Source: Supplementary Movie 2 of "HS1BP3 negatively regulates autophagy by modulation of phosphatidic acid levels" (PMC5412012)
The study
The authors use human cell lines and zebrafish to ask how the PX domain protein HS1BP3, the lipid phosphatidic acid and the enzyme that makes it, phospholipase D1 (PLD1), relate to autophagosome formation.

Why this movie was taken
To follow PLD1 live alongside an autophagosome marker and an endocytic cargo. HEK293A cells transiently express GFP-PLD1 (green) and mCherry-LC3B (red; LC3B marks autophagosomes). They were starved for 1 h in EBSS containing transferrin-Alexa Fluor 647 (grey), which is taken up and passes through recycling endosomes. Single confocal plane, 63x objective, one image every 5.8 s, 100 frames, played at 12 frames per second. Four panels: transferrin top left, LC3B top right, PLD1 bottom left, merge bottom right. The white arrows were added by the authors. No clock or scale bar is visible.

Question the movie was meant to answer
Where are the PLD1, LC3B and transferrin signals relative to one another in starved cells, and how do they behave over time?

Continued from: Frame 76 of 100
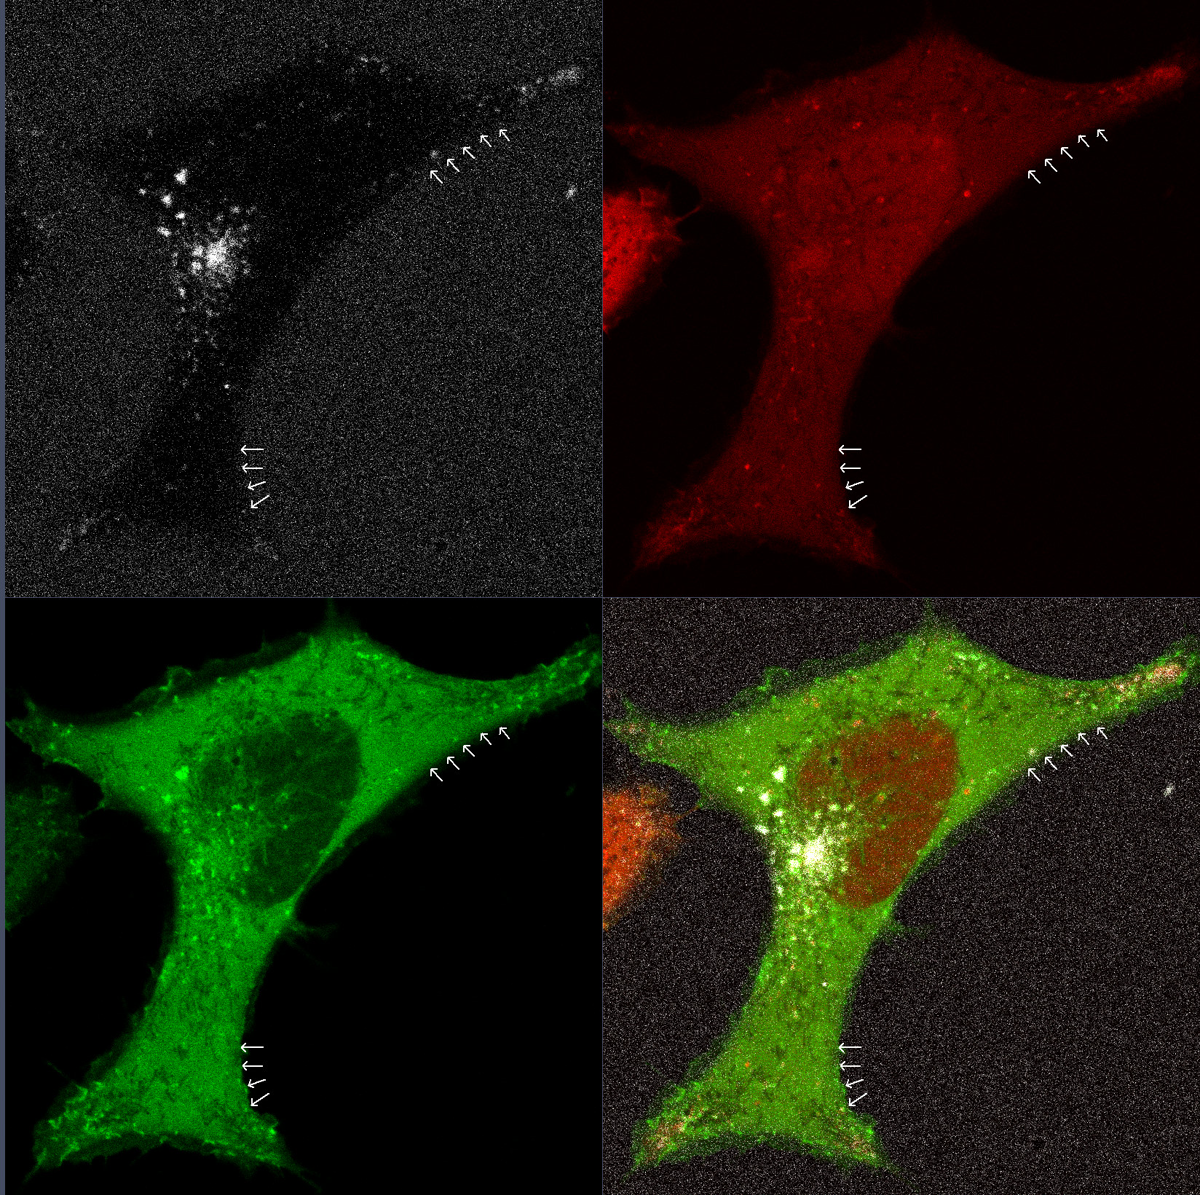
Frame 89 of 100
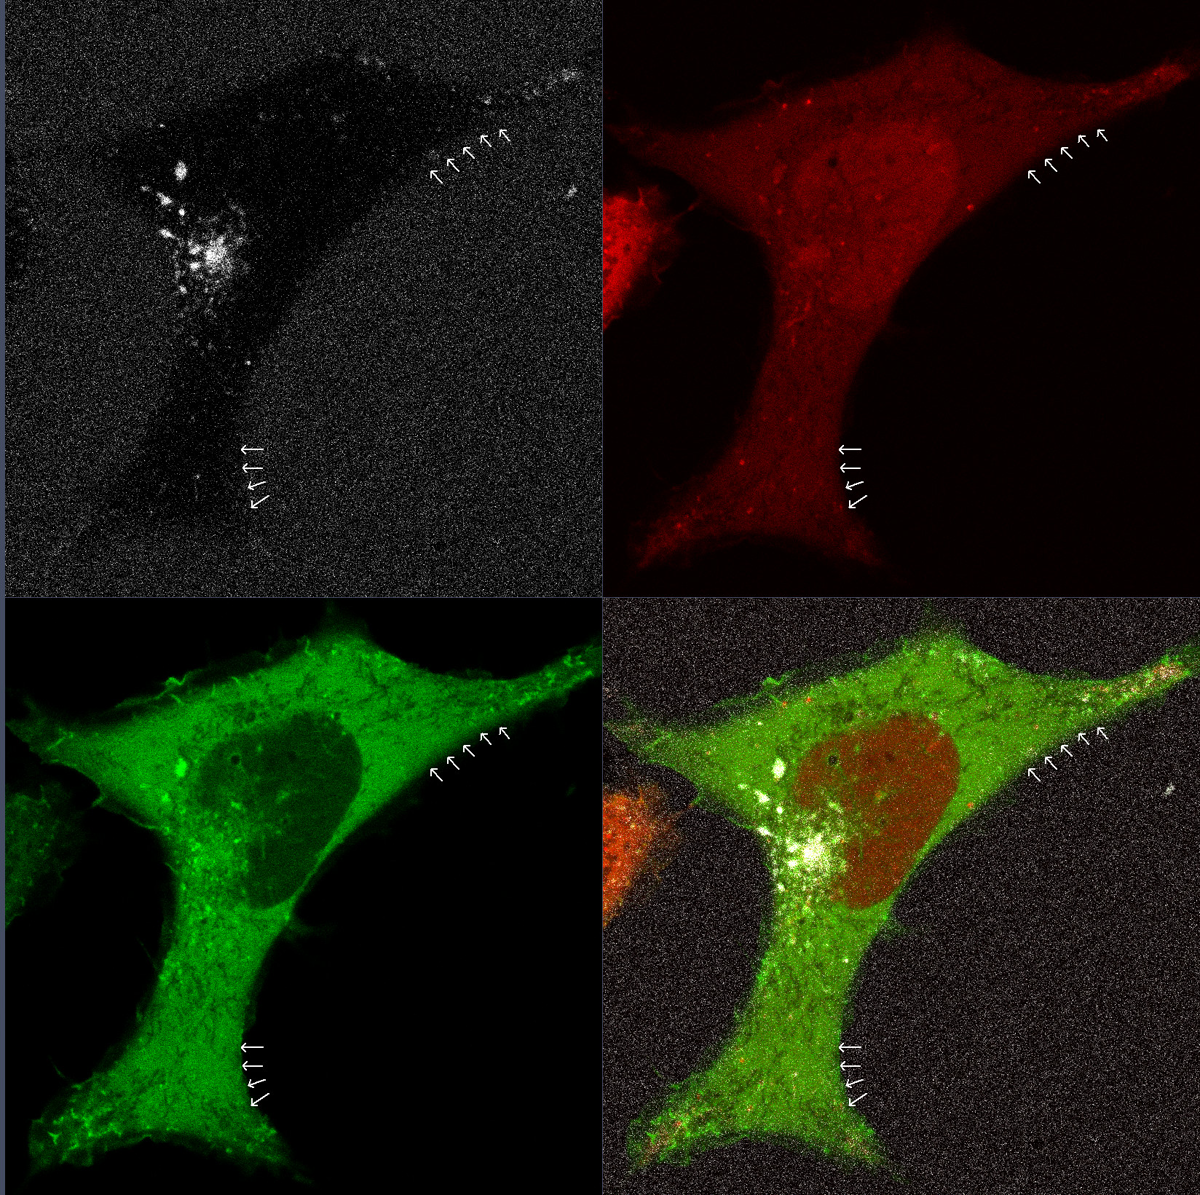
The cell keeps its LC3B tubule below the hub throughout these 75 s, as a thin strand crossing the waist that becomes more oblique. It carries little transferrin and no obvious PLD1. So durable a shape is more likely a membrane extension than a carrier passing through, although its origin is unresolved.

The waist transferrin carrier rests briefly, then moves obliquely to the cell margin and slightly nearer the hub within about 20 s. It stays there for the rest of the interval, nearly a minute. LC3B with it is no stronger than spillover could explain, so its earlier LC3B partner has not returned.

The recycling hub stays beside the nucleus. The large PLD1-positive endosome near the top of the neighbouring group drifts slightly away from the hub but keeps its size, while others beside it elongate. Elongation could be tubulation or a change of plane: threads under the nucleus break into patches, and small carriers in the lower tip fade. The upper-arrow spot dims with them, supporting a basal position.

The LC3B structure beyond the nucleus fades for about 20 s and returns slightly displaced, without obvious transferrin.

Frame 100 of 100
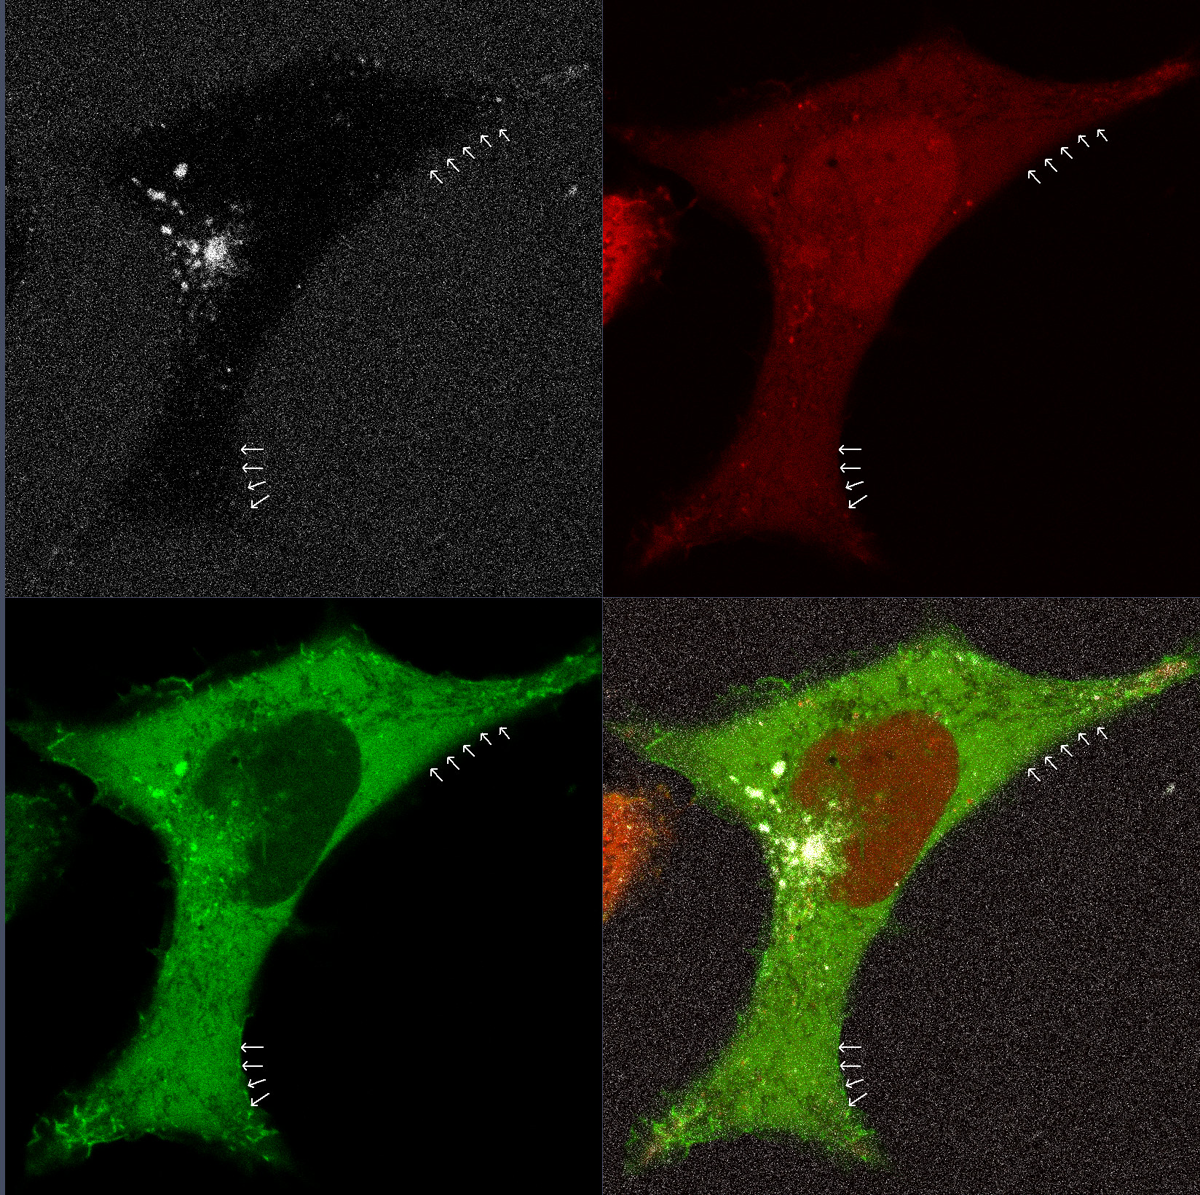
The cell keeps its recycling core beside the nucleus over these 64 s and stretches one of the outer endosomes. The large PLD1-positive endosome persists unchanged, while the one below it elongates into a thin chain, and PLD1 lengthens along the same line. Matched signal on an endosome that changes shape is strong evidence that PLD1 and transferrin share membrane there, alongside the earlier joint runs.

The LC3B tubule below the hub bends and becomes a beaded row with a bright punctum near its end. It may be breaking into vesicles, or only parts of it may lie in the plane. Transferrin spots lie beside it but mostly not on it.

The waist transferrin carrier leaves the margin and moves back inward over the last 35 s, still without a clear LC3B partner. Another transferrin spot between the nucleus and the outer margin stays in place, where one was also seen earlier.

PLD1-rich folds strengthen at the lower tip away from the arrows and a ruffle spreads along the upper margin, while threads under the nucleus fade. The cell edge is probably still ruffling, since focus alone would not explain these opposite changes.

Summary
This starved cell keeps cycling transferrin through an endosomal hub beside the nucleus over about 9.6 min, and it moves structures bearing transferrin and LC3B along both arrowed margins. The hub core stays in place, probably anchored near the microtubule-organising centre. One small carrier leaves a parked spot at the innermost upper arrow at about 46 s and reaches the outermost by 191 s. A second creeps down the lower arrows from about 225 s to beyond the last by 440 s. In both, transferrin and LC3B coincide frame after frame and PLD1 lies just behind for much of the run. A brighter waist carrier shuttles, jumps and reverses with LC3B from about 200 to 385 s, then continues without a clear LC3B partner.

PLD1 also fills the cytoplasm, stays on the largest endosome beside the hub and lines the moving cell edge. The rounded sheet at the tip beyond the lower arrows (about 116 s) narrows to a point, while spiky folds grow at the opposite lower tip. Below the hub, a rounded LC3B body draws out a tubule from about 390 s that lasts to the end. Formation of a new autophagosome is not clearly resolved, because focus shifts move structures in and out of view and LC3B dims, probably mainly through bleaching.

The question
Largely answered. All three markers meet on small structures that move together along the authors' arrows (frames 9–34, upper; frames 40–64, lower, with transferrin and LC3B together to about frame 78). The positions of transferrin and LC3B match within about a pixel in most frames. PLD1 is offset by roughly one spot width toward the rear of the run in both directions, while the channels otherwise align, so it is on or attached to part of the structure rather than spread over it. PLD1 also overlaps transferrin on large endosomes that stay matched through shape changes (frames 1, 50, 75, 89 and 100). Other LC3B structures, including the tubule and the body beyond the nucleus, carry little transferrin or PLD1, and PLD1 lies on cell-edge folds with little LC3B. Weak LC3B signal on very bright transferrin, as at the hub and the parked spot, could include spillover. PLD1's effect on autophagosome formation is not tested here.

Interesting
PLD1 sits behind transferrin and LC3B on both moving structures. It might mark one end of an elongated organelle, such as an autophagic membrane still joined to an endosome, or a vesicle being towed; a delay between channels could add to the gap but would have to exceed one frame during slow stretches. Confidence is high for the offset, low for the cause. Simultaneous imaging at higher resolution, with catalytically dead PLD1, would test this.

The LC3B tubule grows from a rounded body close to, but mostly not on, transferrin endosomes. LC3-positive projections from recycling endosomes have been described as autophagosome precursors (PMC11135841), and autolysosomes also form tubules (PMC6697732). Confidence is high for the tubule, low for its identity. RAB11, LAMP1 and WIPI2 markers would separate these.

LC3B in the nucleus dims less than in the cytoplasm: by about a third, against about 40% beside the nucleus and half in the waist. Bleaching explains the shared loss, and a higher plane much of the difference, because the ratio drops at each refocus. Nuclear enrichment itself is expected: soluble GFP-LC3 is enriched in the nucleus of COS-7 and HeLa cells, and starvation left the ratio unchanged or raised it briefly (PMC2843706). Whole-volume ratios with a soluble reference protein would settle it.

PLD1-rich spiky folds become prominent at the lower tip away from the arrows by 365–574 s. Local phosphatidic acid might promote actin ruffling, or folded membrane might simply concentrate PLD1. Confidence is high for the folds, low for the cause. Imaging a membrane marker, an actin marker and a phosphatidic acid sensor, with and without PLD inhibition, would test this.

